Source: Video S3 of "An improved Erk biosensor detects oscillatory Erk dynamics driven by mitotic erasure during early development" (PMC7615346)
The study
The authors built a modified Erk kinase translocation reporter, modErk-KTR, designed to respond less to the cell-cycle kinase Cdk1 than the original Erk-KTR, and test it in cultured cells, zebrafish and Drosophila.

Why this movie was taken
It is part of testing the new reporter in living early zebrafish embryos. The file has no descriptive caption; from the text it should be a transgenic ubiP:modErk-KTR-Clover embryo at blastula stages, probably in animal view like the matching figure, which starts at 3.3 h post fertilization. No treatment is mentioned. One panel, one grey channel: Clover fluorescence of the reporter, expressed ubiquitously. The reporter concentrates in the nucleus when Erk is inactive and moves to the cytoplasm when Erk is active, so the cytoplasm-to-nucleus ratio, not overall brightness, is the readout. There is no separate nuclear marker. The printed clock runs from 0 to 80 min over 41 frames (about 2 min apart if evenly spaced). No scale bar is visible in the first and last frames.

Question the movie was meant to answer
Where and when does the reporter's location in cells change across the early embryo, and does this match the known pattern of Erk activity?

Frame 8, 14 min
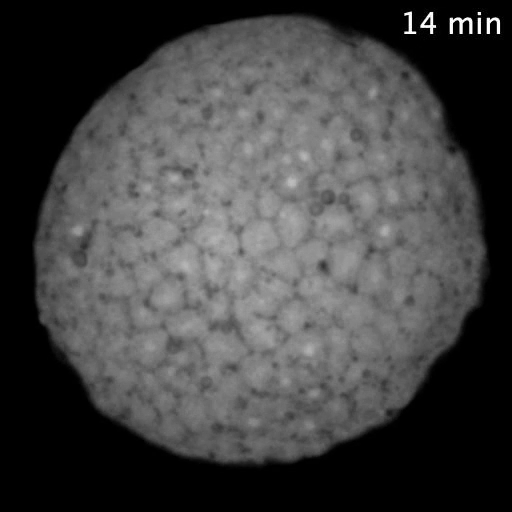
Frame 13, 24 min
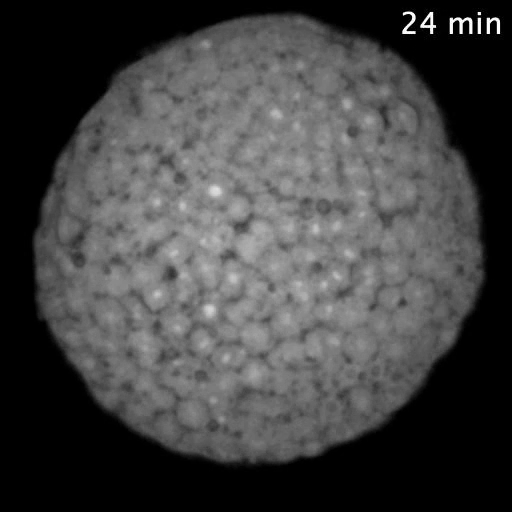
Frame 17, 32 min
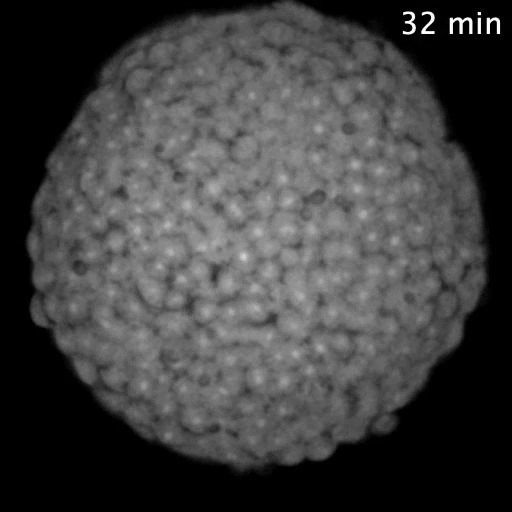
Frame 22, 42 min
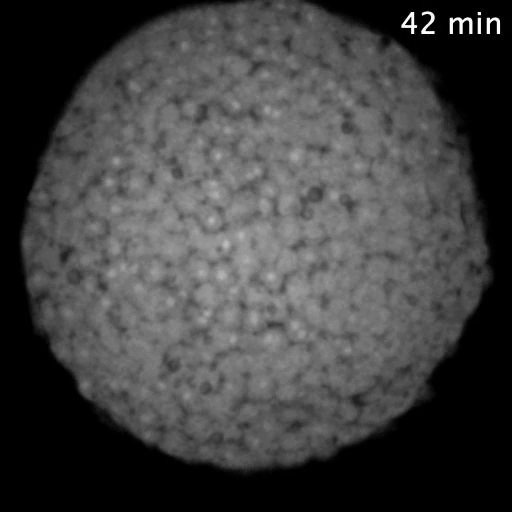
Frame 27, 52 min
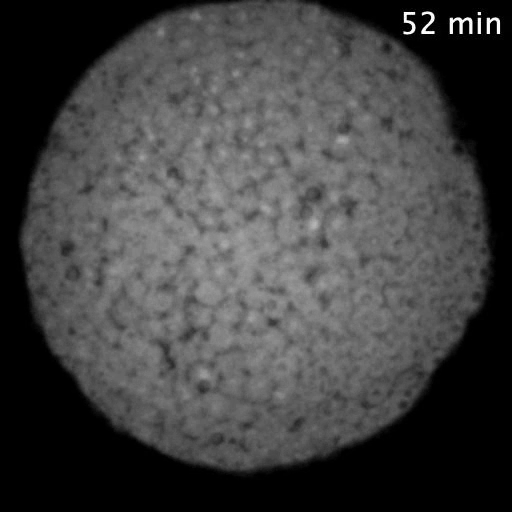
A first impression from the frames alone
Nuclear reporter surges for about one time point just before division, even in cells whose nuclei were depleted. Seen in frames: in traced cells the nuclear-to-cytoplasmic ratio jumped from 0.87 to 1.27 by 20 min and from 0.78 to 1.24 by 22 min, then largely evened out. One of these cells had split by 28 min. The central round cell flashed at 16 min, was even from 18 to 22 min and was cleaving at 24 min. Two further ring cells brightened at 54 and 60 min. Established knowledge: Cdk1 phosphorylation of a KTR should push it out of the nucleus, and envelope breakdown should only equalise it, so a surge inward just before mitosis is the opposite of the confounder the reporter was designed to reduce. Inference: Erk output may collapse in prophase, a phosphatase may strip the reporter, or nuclear transport itself may change at mitotic entry (import up or export down) whatever Erk does. The last option would make this a reporter-independent transport event.

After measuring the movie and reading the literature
Reporter floods the nucleus just before cell division
Just before a zebrafish embryo cell divides, its Erk activity reporter rushes into the nucleus for about two minutes, which is the "mitotic erasure" this paper itself reports; a small last-minute part not needing Erk is possible but untested.

What the movie cannot do comes first. Video S3 has no histone marker, so no flash in it can be staged, and cause cannot be read from it. An unrelated import/export shuttle, the test for general transport, is not in the material.

The flash itself is real. Single nuclei brighten for one two-minute frame and then even out. A detector found 54 bright against 2 dark events, and the tracked ratio goes from a median 0.99 to 1.24 to 1.06, while random positions stay flat. Shuffled frames gave many more hits, because steady nuclei then look transient, so that test is uninformative. Only 16 of 54 nuclei were depleted beforehand, the reader's among them (0.87 to 1.27); 24 were even and 14 still nuclear. Of 16 randomly drawn flashes, 6 were followed by two nuclei or cells within 16 minutes and 10 could not be resolved; none showed a pair at the flash. I scored this by eye, unblinded.

Video S6 supplies the missing marker for one cell. The ratio goes 0.87, 0.88, 1.00, 1.41, 1.13 at one-minute steps, and the peak lies in a large mother nucleus one minute before its chromosomes compact. For that cell, focus and daughter nuclei are excluded; leakage could only equalise, and the nuclear area hardly changed.

This is the paper's headline finding, mitotic erasure. Figure 7 plots it in 56 mother cells, Figure S7B shows phosphorylated Erk lost in prophase and metaphase, and Figure S7E-H tests non-phosphorylatable and phosphomimetic reporters. The authors thus ran most of the checks the reader proposed. Wild-type reporter falls steeply while both mutants stay nearly flat until two minutes before mitosis, so transport alone is an unlikely cause.

One loose end remains. The non-phosphorylatable reporter (20 cells) also moves inward in the last minute, by eye from about -0.2 to -0.5, and leakage would move it the other way. The spread is wide, and segmenting condensing nuclei could produce it. Twelve of 54 flashes lie in the inner half of the embryo, where Erk input should be low. The original reporter in Video S1 gave 29 bright and 0 dark flashes, but about 1 of 12 followed cells convincingly divided, so it is only a lead. Against a general surge, Drosophila Figure S6A shows evening out without visible excess, at three-minute sampling.

Nearest outside paper opened: PMC8823707, prophase barrier loss, where import cargo leaks out instead. Verdict: confirmed and already in the source paper.

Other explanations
1. Changed net nuclear transport at mitotic entry, regardless of Erk. For: Fig. S7H, AAA (n=20) by eye from about -0.2 to -0.5 log2(C/N) between -2 and -1 min, EEE (n=22) from about 0.65 to 0.4. Weak: flashes in S1 (29 vs 0) because staging failed there (about 1/12). Against: wild type (n=10) falls steeply while AAA and EEE stay nearly flat until -2 min; EEE stays cytoplasmic on average. The decisive test, an unrelated NLS/NES shuttle, is not in the material. Sole cause 5%; last-minute contributor 35%.
2. Leakage through a failing envelope (the authors' reading of late EEE). Can only equalise, so cannot give 1.41 in S6 (1 cell) or a median 1.24 in S3. As cause of the surge <5%.
3. Nuclear shrinkage. In S6 H2B area is 893 to 846 px as N/C goes 1.00 to 1.41 (1 cell). <5%, but chromatin binding was not tested.
4. Focus, movement, or new daughters. 54 vs 2, flat controls, and S6 argue against; 10/16 unresolved cells mean some S3 flashes could still be this. 5-10% of events.
5. Frame, saturation or splice artefact: no frame-wide jump. <1%.

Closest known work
PMC7615346 (source, opened): same reporter, organism, timing and shape; it quantifies marginal mesendoderm from about 4.6 hpf, S3 adds only that similar flashes occur across the blastula from about 3.3 hpf.
PMC8823707 (opened, passages): nuclear barrier partly lost in prophase before lamina disassembly in chicken DT40 cells; there NLS cargo leaks out, here reporter accumulates. Nearest opened paper outside the source.
PMC13434721 (search abstract only): cyclin B1 enters the nucleus at mitotic onset; different cargo.
PMC11871455 (search abstract only): KTR position depends on import, export, diffusion; not mitosis.
A further paper I tried to open was unavailable and is not used.
Left as new: at most an untested phosphorylation-independent component in the last minute.

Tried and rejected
Frame shuffling as a null (446 and 388 hits). S4 as a repeat (18 vs 12). S1 as proof that Cdk1-responsive Erk-KTR surges before mitosis: withdrawn, about 1 of 12 followed cells convincingly divides. Counting all bright nuclei per frame does not separate flashes. My earlier 'several split' is replaced by 6/16. Leakage alone, shrinkage, focus, daughters. Eight searches found no separate report of a phospho-independent KTR surge in prophase; the search covers titles and abstracts only.

